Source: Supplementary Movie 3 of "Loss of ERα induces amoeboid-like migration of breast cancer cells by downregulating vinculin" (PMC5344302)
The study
The authors change the level of ERα, and of the focal adhesion protein vinculin, in human breast cancer cell lines and study invasion, metastasis and how single cells move in a 3D matrix.

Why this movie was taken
It is one of a set of example movies used to sort the behaviour of MCF-7 cells at their edges into classes. Cells were embedded in Matrigel, with a serum-containing chemoattractant placed to the right of the observation point. Three populations were filmed (control, ERα-deleted by CRISPR/Cas9, and ERα-deleted treated with the matrix metalloproteinase inhibitor GM6001); which one is shown here is not stated. Imaging is label-free phase holography (HoloMonitor M4, 40x objective), a single grey-scale panel; in such images brighter generally means a larger phase shift (optically thicker). The methods give one image every 2 min, over 4 h, played at 15 frames per second; no clock is printed. Printed scale bar 44.3 µm.

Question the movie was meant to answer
How do the outline, shape and position of a cell in 3D matrix change over time, and what are the size and lifetime of any protrusions?

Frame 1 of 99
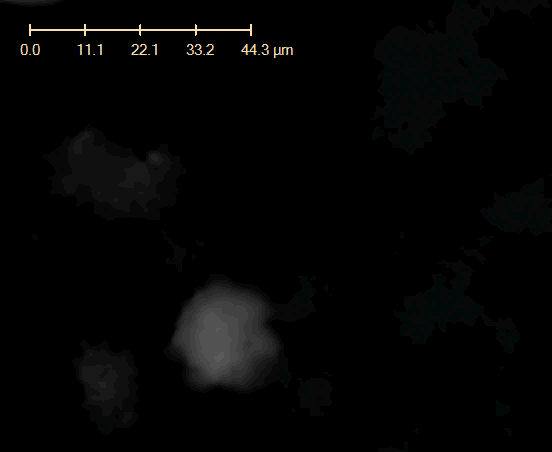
An MCF-7 cell, from an ERα-positive, epithelial-type breast cancer line, is embedded in Matrigel, a gel rich in laminin and collagen IV, with serum attractant on one side. To move through such a gel, cells generally either push out actin-driven protrusions, grip the matrix through integrins and vinculin-containing focal adhesions, and often cut it with metalloproteinases, or they use cortical actomyosin contraction to drive pressure-filled blebs and squeeze through gaps. The size and lifetime of protrusions help tell these apart: blebs typically come and go within a minute or two, so images 2 min apart would catch them only as snapshots, whereas adhesion-backed protrusions can last much longer. The study asks how losing ERα, or blocking metalloproteinases, shifts this behaviour; which population this cell belongs to is not stated.

At the start the cell is compact and rounded, about 21–22 µm across, with its optically thickest mass in the middle, as expected when cortical tension outweighs spreading. Its edge is not smooth: two broad, blunt lobes flank a notch on the side facing the attractant, and there is no clear long protrusion. The lobes could be blebs, short protrusions or simply an irregular cortex; one frame cannot decide. The faint patches nearby may be thin or out-of-focus cells, or matrix.

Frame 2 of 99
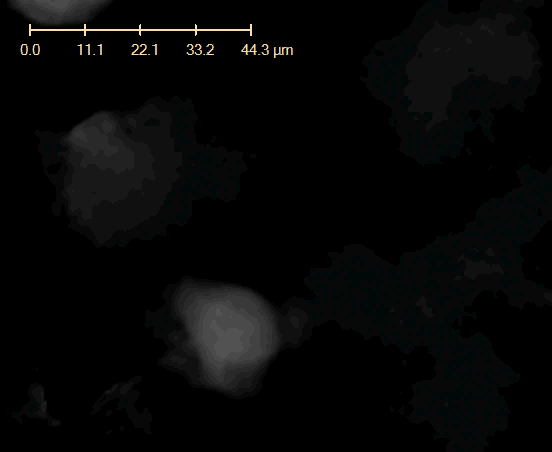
The cell has redrawn its outline within one imaging interval, nominally about 2 min, so its cortex is highly dynamic. The two blunt lobes and notch facing the attractant have gone, leaving a smooth, convex edge. On the opposite flank the body has drawn in to an oblique, nearly straight edge, with a blunt corner at one end and a ragged, optically thin fringe reaching several micrometres beyond it.

Such rapid loss suggests the lobes were not long-lived, adhesion-anchored protrusions. Blebs reabsorbed by actomyosin contraction would fit, as would short actin-driven protrusions or rotation of the cell. The fringe could be thin lamella or retracting membrane, but faint patches across the field also changed, so part of it may be background phase.

The thick centre lies about 2 µm nearer the attractant, yet the edge on that side has hardly advanced: the cell has redistributed its mass, without clear migration so far. Another cell has come further into view at the field's edge.

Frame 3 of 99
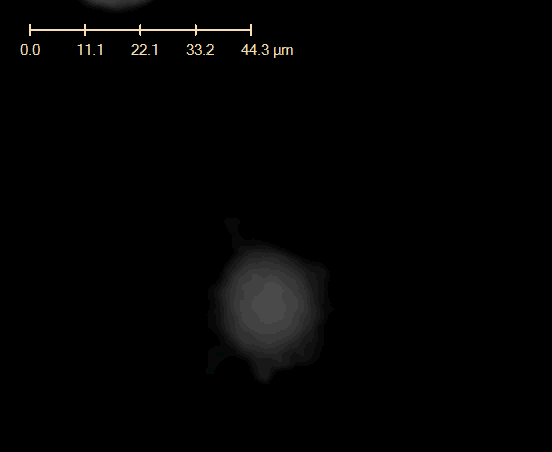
The cell looks rounder, but much of that change may be optical. Its angular outline is now smooth, with optical thickness falling off evenly from the centre, yet its thick core keeps almost the same size and slight elongation, about 21 by 18 µm. At the same moment its margins became much softer and the faint patches across the field vanished, as expected if the view was refocused. Cortical actomyosin tension could still have pulled in the oblique flank and blunt corner, which have gone, but one interval with a likely refocus cannot show it.

The cell now has a thin margin, 2–3 µm wide, on the attractant-facing side, a blunt nub about 4 µm long on the lower flank, and two faint processes about 5–6 µm long on the opposite flank. The processes could be filopodia or retraction fibres still gripping matrix; they are barely above background, so only persistence would show they are real.

The cell sits about 8 µm further toward the attractant and 5–6 µm toward its upper flank, but the neighbour at the field's edge shifted at least as far the same way, so stage or gel movement probably dominates. The earlier 2 µm shift of the thick centre is therefore weak evidence for mass redistribution, and the vanished patches suggest that much of the fringe was background.

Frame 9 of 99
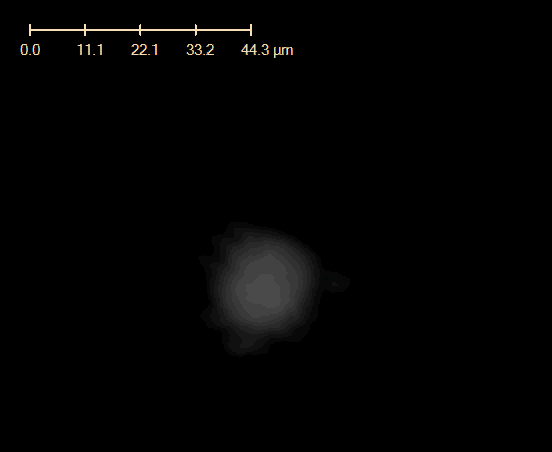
The cell keeps its rounded body, about 20 µm across in its thick part, while its edge pushes out and withdraws small protrusions on several sides over about 12 min. A blunt, fairly thick lobe, several micrometres across, grew on the flank away from the attractant and largely flattened within two or three intervals. It arose where one of the earlier faint processes lay, so that process was probably real. The other, on the upper flank, was gone by the next image, but nearly the same place swelled into a thick lobe 2 min later and then bore a thin process almost 5 µm long, which also soon went. That flank is therefore active again within minutes of losing a protrusion.

Later activity included the attractant-facing side, where a lobe came and went and a small nub was followed by a faint process, now about 6 µm long with a swollen tip.

Lobes seen in a single image fit blebs pushed out by cortical contraction, which in other cells inflate within 10–30 s and retract in 1–2 min (PMC4632591). The lobe that lasted about 4–6 min outlives that cycle, so it would need refilling, or actin-driven extension. None has become a lasting anchor or drawn the body after it. The cell's net shift, about 4 µm mostly across the attractant direction, may be drift, since the neighbour left the field the same way.

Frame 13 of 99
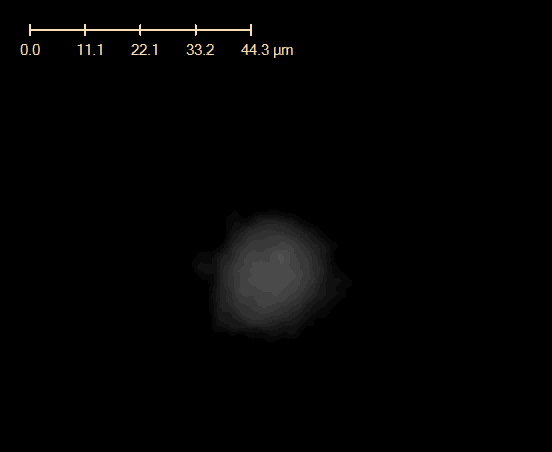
The cell is still remodelling its edge on several sides without committing to one front. The process with the swollen tip, facing the attractant, vanished within one interval. On the same half of the cell, a pointed corner came and went, a thicker lobe appeared two images later, and a broad, thin skirt now lies beside that site. On the opposite flank, a wide, thin margin thickened into a lobe by the next image, then shrank, fitting a bleb that fills and is pulled back by cortical actomyosin, though a short actin-driven lamella could do the same.

A small knob away from the attractant behaves differently: it has lengthened over three images to about 4 µm at one site. It may be gripping matrix, but about 4 min is too short to show that.

The body looks about 2 µm broader without its centre becoming obviously thinner, so simple flattening is unlikely and refocusing may contribute. It has shifted 2–3 µm, partly toward the attractant, but with no neighbour left in view, drift cannot be excluded.

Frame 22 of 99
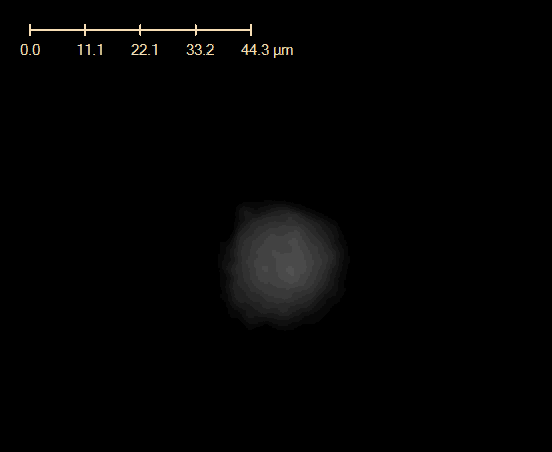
The cell still explores its surroundings with short-lived protrusions, but one site now stands out. The knob facing away from the attractant, which earlier looked like a possible matrix grip, was gone within two intervals, so it was not a lasting anchor; the thin skirt on the opposite flank also withdrew.

Meanwhile a small point on the upper flank, on the half away from the attractant, grew into a thin process about 4–5 µm long and stayed for roughly 8 min. It was then lost within one interval, and about 4 min later a broader protrusion formed near the same place and is now a blunt corner. This could be a locally weak cortex or a site of repeated actin assembly or matrix contact.

On the attractant-facing side, a thick, rounded lobe about 3–4 µm long appeared within one interval and had flattened by the next, so it lasted less than about 4 min. Its rounded shape, thickness and speed make it one of the better candidates for a bleb so far. The body stays round, with little change in width. Its net shift of about 3 µm, partly toward the attractant, could be slow migration or drift; no protrusion visibly pulls it.

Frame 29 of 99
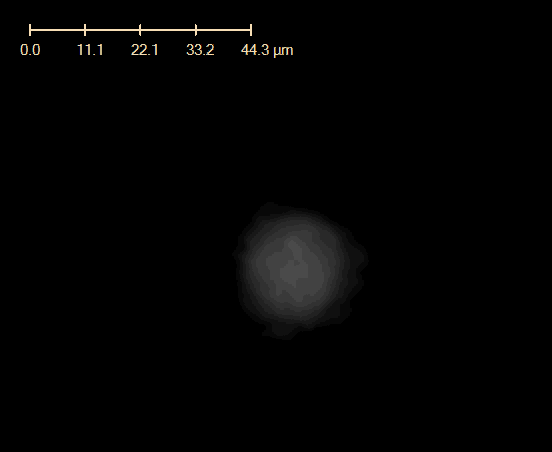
The cell keeps rebuilding its edge, but the upper-flank site away from the attractant now looks like a longer-lived protrusive region. Its blunt corner shrank, then within about 4 min grew into a pointed protrusion roughly 4 µm long. It narrowed, broadened and sank to the present low hump over another 10 min. Repeated actin assembly or a locally weak cortex could sustain this. A firm matrix anchor seems less likely, because the site changes shape continually and has moved slightly around the cell's edge.

Elsewhere, protrusions still turn over quickly. Small points on the lower flank vanished within one interval. Later, a small, thick bump there gave way to a thin flap, perhaps a bleb collapsing beside new membrane. Facing the attractant, thin margins come and go; the present one is 3–4 µm wide, too recent to call a leading edge.

The rounded body has moved only 2–3 µm, mostly toward the attractant. Slow migration is possible, but without a fixed reference drift remains possible too.

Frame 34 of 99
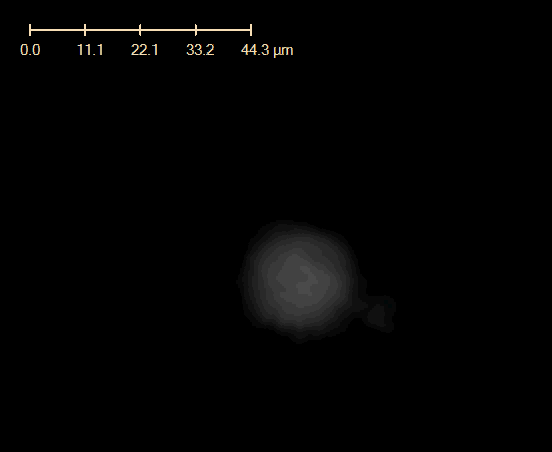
The cell has sent out its longest protrusion so far, on the lower part of the attractant-facing side. A narrow, thin neck now leads to a swollen head about 6 µm across, reaching roughly 8 µm beyond the body. Two minutes earlier only a small corner, about 2–3 µm long, stood near that site, so growth was fast, around 3 µm/min or more. A bleb pushed through a small gap in matrix or cortex could produce this neck and head, as could an actin-driven process with a spreading tip. The head is optically thin, and a shed fragment or material beside the cell is not excluded. Its persistence will help decide.

The rest of the edge has meanwhile become smoother. The upper-flank site swelled and sank again before nearly flattening, and the broad attractant-facing margin narrowed without becoming a leading edge. A pointed process on the lower flank largely withdrew within one interval. The rounded body shifted only 2–3 µm, mainly across the attractant direction, so the new protrusion has not yet visibly pulled it.

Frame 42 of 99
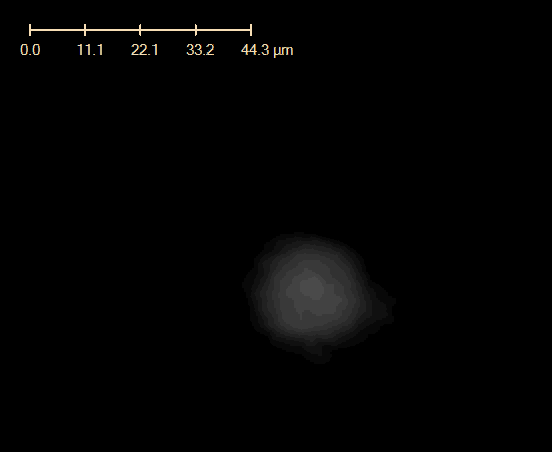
The cell keeps pushing out at the lower attractant-facing site for about 16 min, making it another longer-lived protrusive region. The neck and head became a broad-based wedge within one interval, so a detached fragment now seems unlikely. The site shortened, then stretched into a thin finger about 9 µm long, shrank within about 2 min to a point of 3–4 µm and is now a blunt protrusion of similar length. Repeated actin-driven extension and withdrawal fits this better than one long-lasting bleb, though successive blebs at a weak cortex remain possible.

The upper-flank site, nearly flat before, formed corners again and has now sunk back. On the lower flank, a thin skirt came and mostly went, followed by a new flap.

The body moved about 3–4 µm, partly toward the attractant. Only about 1 µm of this came as another object appeared briefly at the field's edge, so that appearance says little about drift. The steps from image to image go back and forth, and they do not follow the finger's extension and withdrawal, so sustained pulling by the protrusion is still not evident.

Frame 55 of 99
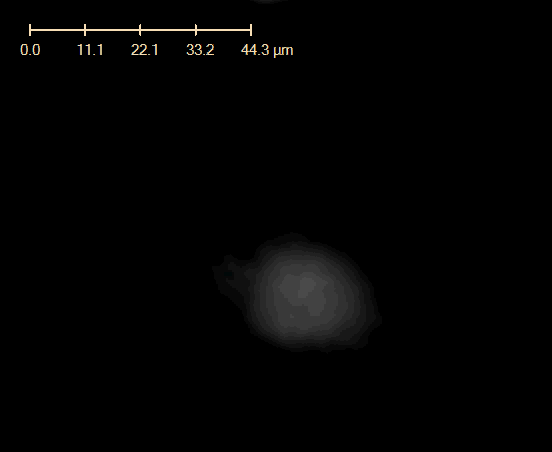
The cell has held its lower attractant-facing protrusion through most of this interval, then sent out a large new one on almost the opposite side. The older site stayed a wedge or blunt point for about 22 more minutes, some 38 in all, before sinking to a low corner within the last 4 min. That lifetime strengthens the case for renewed activity at one place, by actin assembly perhaps with matrix contact, or by repeated blebs; a single bleb is very unlikely.

The upper-flank site away from the attractant also revived, with thin points of about 3 µm early on and a ragged flap about 10 min before the end. The large new protrusion then opened lower on that flank, where nothing was distinct about 8 min ago. It came out as a point about 4 µm long, rounded into a knob, then extended to about 5–6 µm and acquired a very thin patch, more like a thin sheet than a full bleb. Its growth as the other shrank could mean competition for actin or membrane, or coincidence.

A flap on the lower flank came back for a single image. The body shifted only 1–2 µm, mainly away from the attractant, so even the long-lived protrusion has produced no clear advance.

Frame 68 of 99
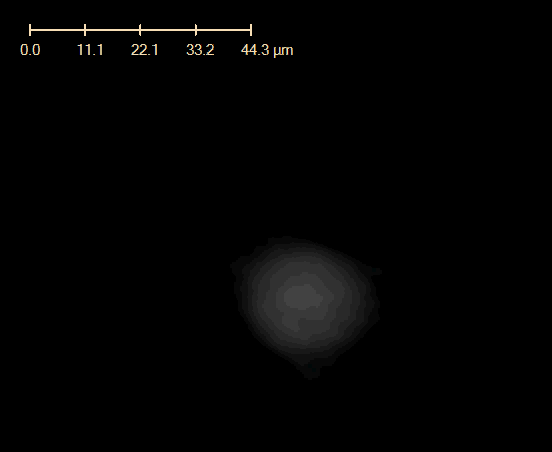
The cell keeps swapping protrusive sites without advancing. The large protrusion away from the attractant narrowed into a finger about 8–9 µm long within 4 min, shortened over the next 4 min, then became a broad, thin margin and finally a small corner. This sheet-to-finger change fits actin-driven extension, then withdrawal by actomyosin or loss of matrix grip, better than one bleb.

The older attractant-facing site swelled again into a wedge about 5–6 µm long, then sank. Both sites were extended together for a time, so simple competition between them, suggested earlier, is less convincing.

A third site then opened on the lower flank: a thin, slanting process about 6 µm long appeared within one interval, at 3 µm/min or so, widened into a flap, narrowed to a stalk and is now a short, pointed wedge. Its roughly 16 min lifetime suggests renewed actin assembly, perhaps with brief matrix contact, or repeated blebbing there; faint patches beside the stalk are probably background phase, since similar patches appeared across the field for a few images. A fourth protrusion, about 4 µm long on the upper attractant-facing side, came and went within about 6 min. The body has rounded from an oblique oval but shifted only about 1 µm, so protrusion remains uncoupled from clear migration.

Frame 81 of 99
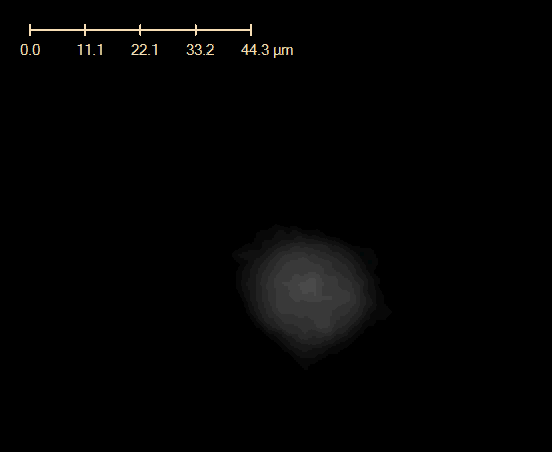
The cell has kept its lower-flank site protrusive throughout these 26 minutes, about 42 in all, by reshaping it rather than holding one structure. The narrow wedge widened into a ragged, thin skirt within about 4 min, merged into a broad-based taper, sharpened, shrank and is now a point again, at its lowest standing only 1–2 µm beyond the rest of the edge. Repeated actin assembly fits this best; successive blebs at a weak cortex remain possible. Optically thicker cytoplasm now reaches into the base, giving the body a teardrop shape.

The tip has moved with the body, about 2 µm, mostly across the attractant direction and away from where the wedge points. The wedge is therefore not visibly pulling the cell, though drift could hide a matrix grip.

Elsewhere, a thin margin on the upper flank away from the attractant receded, and a small corner came, went and returned. A point of about 3 µm has just formed near the older attractant-facing site. A neighbour briefly entered the field without a matching shift here, so earlier inferences of shared drift from such appearances are less secure.

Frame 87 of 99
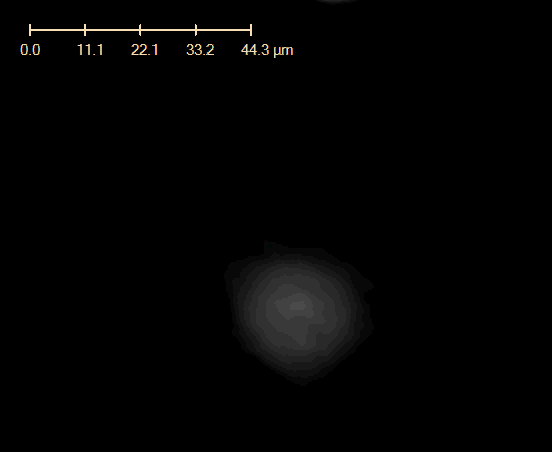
The cell keeps its lower-flank site protrusive for another 12 minutes, about 54 in all, but with less extension: the sharp wedge blunted, briefly formed a small thin point, turned ragged and is now a low taper. Weaker actin assembly under continuing cortical tension would fit.

Elsewhere, the new attractant-facing point spread into a ragged margin within one interval and then flattened, so it did not revive the older site for long. Higher on that side, a broad, thin margin about 4 µm wide appeared in one image and had mostly withdrawn by the next, too briefly to separate a lamella or collapsed bleb from background phase. Corners on the upper flank away from the attractant also came and went.

The body now lies about 4 µm toward the lower flank and 2 µm away from the attractant. Much of the first shift came in two abrupt steps as a neighbour entered from the opposite side, so drift is likelier than the shrinking wedge pulling the cell.

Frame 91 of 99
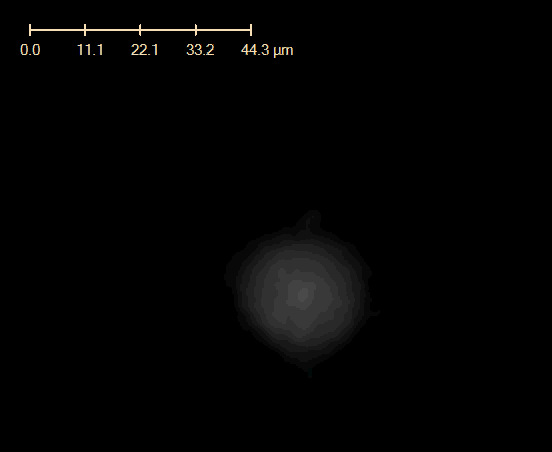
The cell has opened protrusive activity on its upper flank, slightly toward the attractant, while its lower-flank site persists for about 8 more minutes, some 62 in all. The upper flank first pushed out a thin, rounded knob about 4 µm long and 5 µm wide within one interval, which then collapsed into a low, ragged margin. That suits a bleb that inflated and was pulled back by cortical actomyosin. After about 4 min as a low hump, nearly the same place sent out a narrower finger, also about 3–4 µm long. Its shape hints at actin-driven extension, but a second bleb from a weakened cortex is equally possible.

The lower wedge sharpened again, then shrank to a small point with a thin tip, possibly a retraction fibre. A tiny spur facing the attractant is too new to interpret.

The body moved 3–4 µm, mainly toward the upper flank and in small steps, as the neighbour left the field the same way. That suggests drift; the short-lived knob did not visibly pull the cell.

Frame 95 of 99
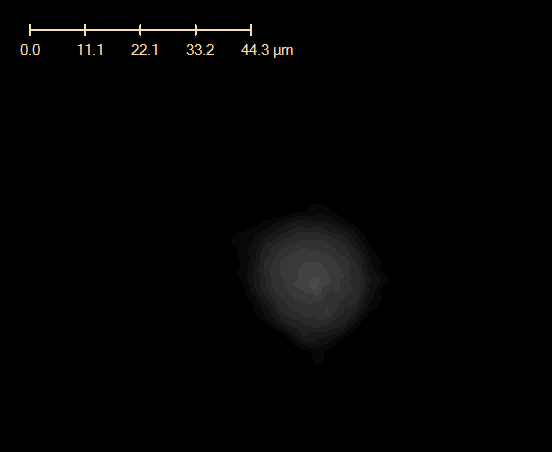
The cell keeps renewing thin protrusions without settling on a front. The upper finger had collapsed into a low hump by the next image, so it was no lasting anchor; a bleb pulled back by actomyosin or a short actin-driven process fits equally well.

The lower-flank site persists for about 70 min in all. Its thin tip first appeared as a separate speck, perhaps the end of a retraction fibre whose middle was too thin to detect, or a shed fragment. The speck then vanished, and the remaining taper swelled into a blunt point before narrowing to a stub about 3 µm long, consistent with renewed actin assembly.

On the upper flank away from the attractant, a thin margin persisted, varying in outline, and has now drawn out into a corner. The attractant-facing spur shrank away within about 4 min, and a new point has formed nearby.

Most of the 3–4 µm shift, toward the upper flank and attractant, came in the last interval as the whole body moved together, so drift is likelier than a pull.

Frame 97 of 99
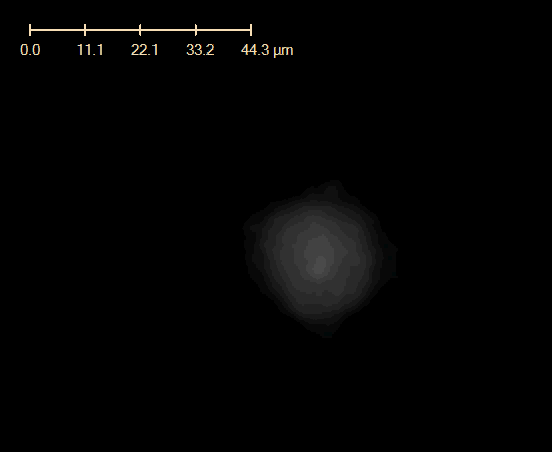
The cell keeps several protrusive sites working at once, and none has become a front. The lower-flank site has now lasted about 74 min in all: its narrow stub was replaced within one interval by a broad-based taper, which then shortened to a blunt point. This fits the earlier pattern of repeated actin assembly and withdrawal rather than a fixed matrix anchor.

The low hump on the upper flank first sharpened and then grew into a knob about 3 µm long, with slightly thicker cytoplasm entering its base. A refilling bleb or an actin-driven protrusion could both do this. The point facing the attractant persisted and broadened into a thin margin, 3–4 µm wide with a blunt outer edge; it is too thin and too recent to call a lamella. The corner away from the attractant broke into a ragged edge, then partly re-formed.

The body shifted about 4 µm, mostly toward the upper flank, but first moved slightly away from the attractant and then back toward it, suggesting drift more than directed pulling.

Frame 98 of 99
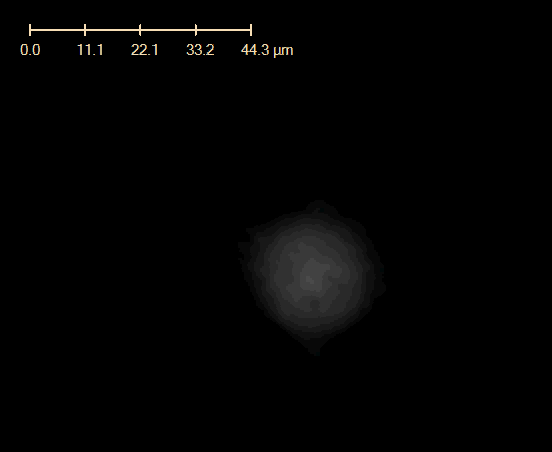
The cell keeps its thin protrusions active while its body jumps back toward the lower flank by about 3–4 µm and about 1 µm away from the attractant, undoing most of the previous shift. The lower tip moved almost equally with the body. Such a reversal within one interval fits drift or gel movement better than migration, and the lower point is unlikely to have pulled the cell.

The lower-flank site, now about 76 min old, has sharpened from a blunt point into a thin taper, consistent with continued renewal by actin assembly. The upper knob has become a broader, lower dome, slightly further from the attractant, as a settling bleb or a reshaped actin-driven protrusion would. The attractant-facing margin has drawn in and become uneven within one interval, so it was not a stable lamella. Away from the attractant, the corner has broken up again into a ragged fringe, too thin to separate retracting membrane from background phase.

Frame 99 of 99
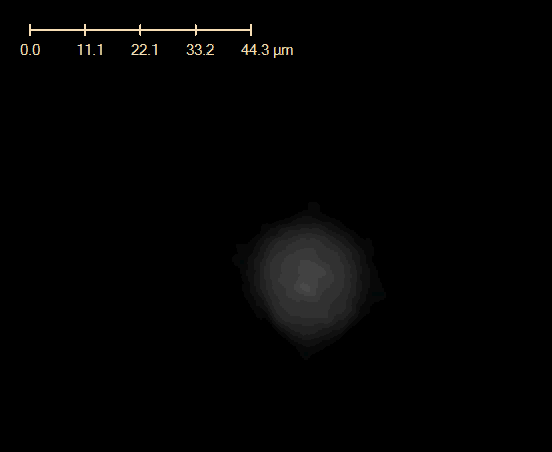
The cell ends the movie still round and still protruding from several sites, with no dominant front. Its upper dome has narrowed within one interval to a nub about 2 µm wide on a tapered base, fitting a bleb being pulled back by cortical actomyosin or an actin-driven protrusion reshaping. The lower-flank site, now about 78 min old, has broadened from a sharp taper, and its tip again moved with the body.

Facing the attractant, the uneven margin has drawn out into a thin wedge about 3–4 µm long. Its tip stayed nearly in place while the body shifted about 1 µm away, so brief matrix grip is possible, but one interval cannot show it. On the opposite flank, the ragged fringe has gathered into a small forked point, making real membrane likelier than background.

Across the movie, individual shapes turned over within minutes while favoured sites lasted tens of minutes. This suggests local renewal of protrusion without productive traction; the movie alone cannot identify the treatment.

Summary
In a gel, a tumour cell advances when protrusion, matrix grip and contraction work together. This MCF-7 cell mainly showed the first. Assuming 2 min per frame, it covered about 196 min.

The lobed cell looked smoother and rounder by 4 min, although its thick core hardly changed and a refocus probably contributed. It then pushed out and withdrew thin protrusions around its edge. Most shapes changed within 2–8 min, but certain sites kept renewing: the upper flank away from the attractant (active from the first minutes, clearest at roughly 26–98 min), the lower attractant-facing side (about 66–118 min, with a brief low), and the lower flank (about 118 min to the end). Repeated actin assembly or recurrent blebs at a weak cortex could sustain such sites; with no actin or membrane marker, the movie cannot separate them.

After an early jump that was probably stage or gel movement, the body gained about 7–8 µm toward the attractant, nearly all between about 32 and 82 min, then nothing further. Most of that gain came before the long-lived attractant-facing protrusion appeared. Slow migration and drift cannot be separated, and no protrusion visibly pulled the cell.

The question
The movie answers this partly. Outline changed in nearly every image, while the body stayed round or briefly oval (frames 3, 13, 55, 99). Most protrusions were 2–5 µm long; the largest reached 7–9 µm (frames 34, 37 and 56–58). Individual shapes usually lasted one to a few images, whereas sites lasted up to about 52 and 78 min (frames 34–60 and 60–99). Position is less certain: the body typically jumped about 1 µm between images and sometimes 3–4 µm (frames 83–84, 97–98). In the authors' companion movie of an almost static "stable adhesion" cell the jumps are as large, so much of this is probably positional noise. The companion titles leave "bleb" as the likely class for this movie; a companion legend puts blebs below 2 µm, and the longer fingers here exceed that. Sampling every 2 min cannot resolve a bleb cycle, in which expansion takes 10–30 s and retraction 1–2 min in other cells (PMC4632591). One cell of unstated treatment cannot show an effect of ERα or metalloproteinase inhibition.

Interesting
First, the cell broadened only modestly, by about 2 µm, from 25–26 to 27–28 µm at its faint margin, and its centre became slightly thinner, while its thick core and summed phase changed little (frames 3–99). The much smaller width at the start is not comparable, because the margin was sharper then. Slight flattening without gain of dry mass fits, but slow defocus could look the same; confidence is low. Confocal height and volume would decide.

Second, protrusive sites outlived their individual shapes many times over (frames 34–60 and 60–99). A local Rac1 or actin-nucleation hotspot, or a weak cortex, could provide this memory. Confidence in persistence is good, in mechanism low. LifeAct with a membrane marker every few seconds, plus Arp2/3 or myosin inhibition, would test it.

Third, protrusion stayed uncoupled from advance: while the attractant-facing site was active, the body made no lasting gain toward the attractant (frames 34–60). Adhesions may be too weak, or the gel may resist. Confidence is moderate because drift is uncorrected. Embedded beads, traction imaging and labelled vinculin would measure grip.

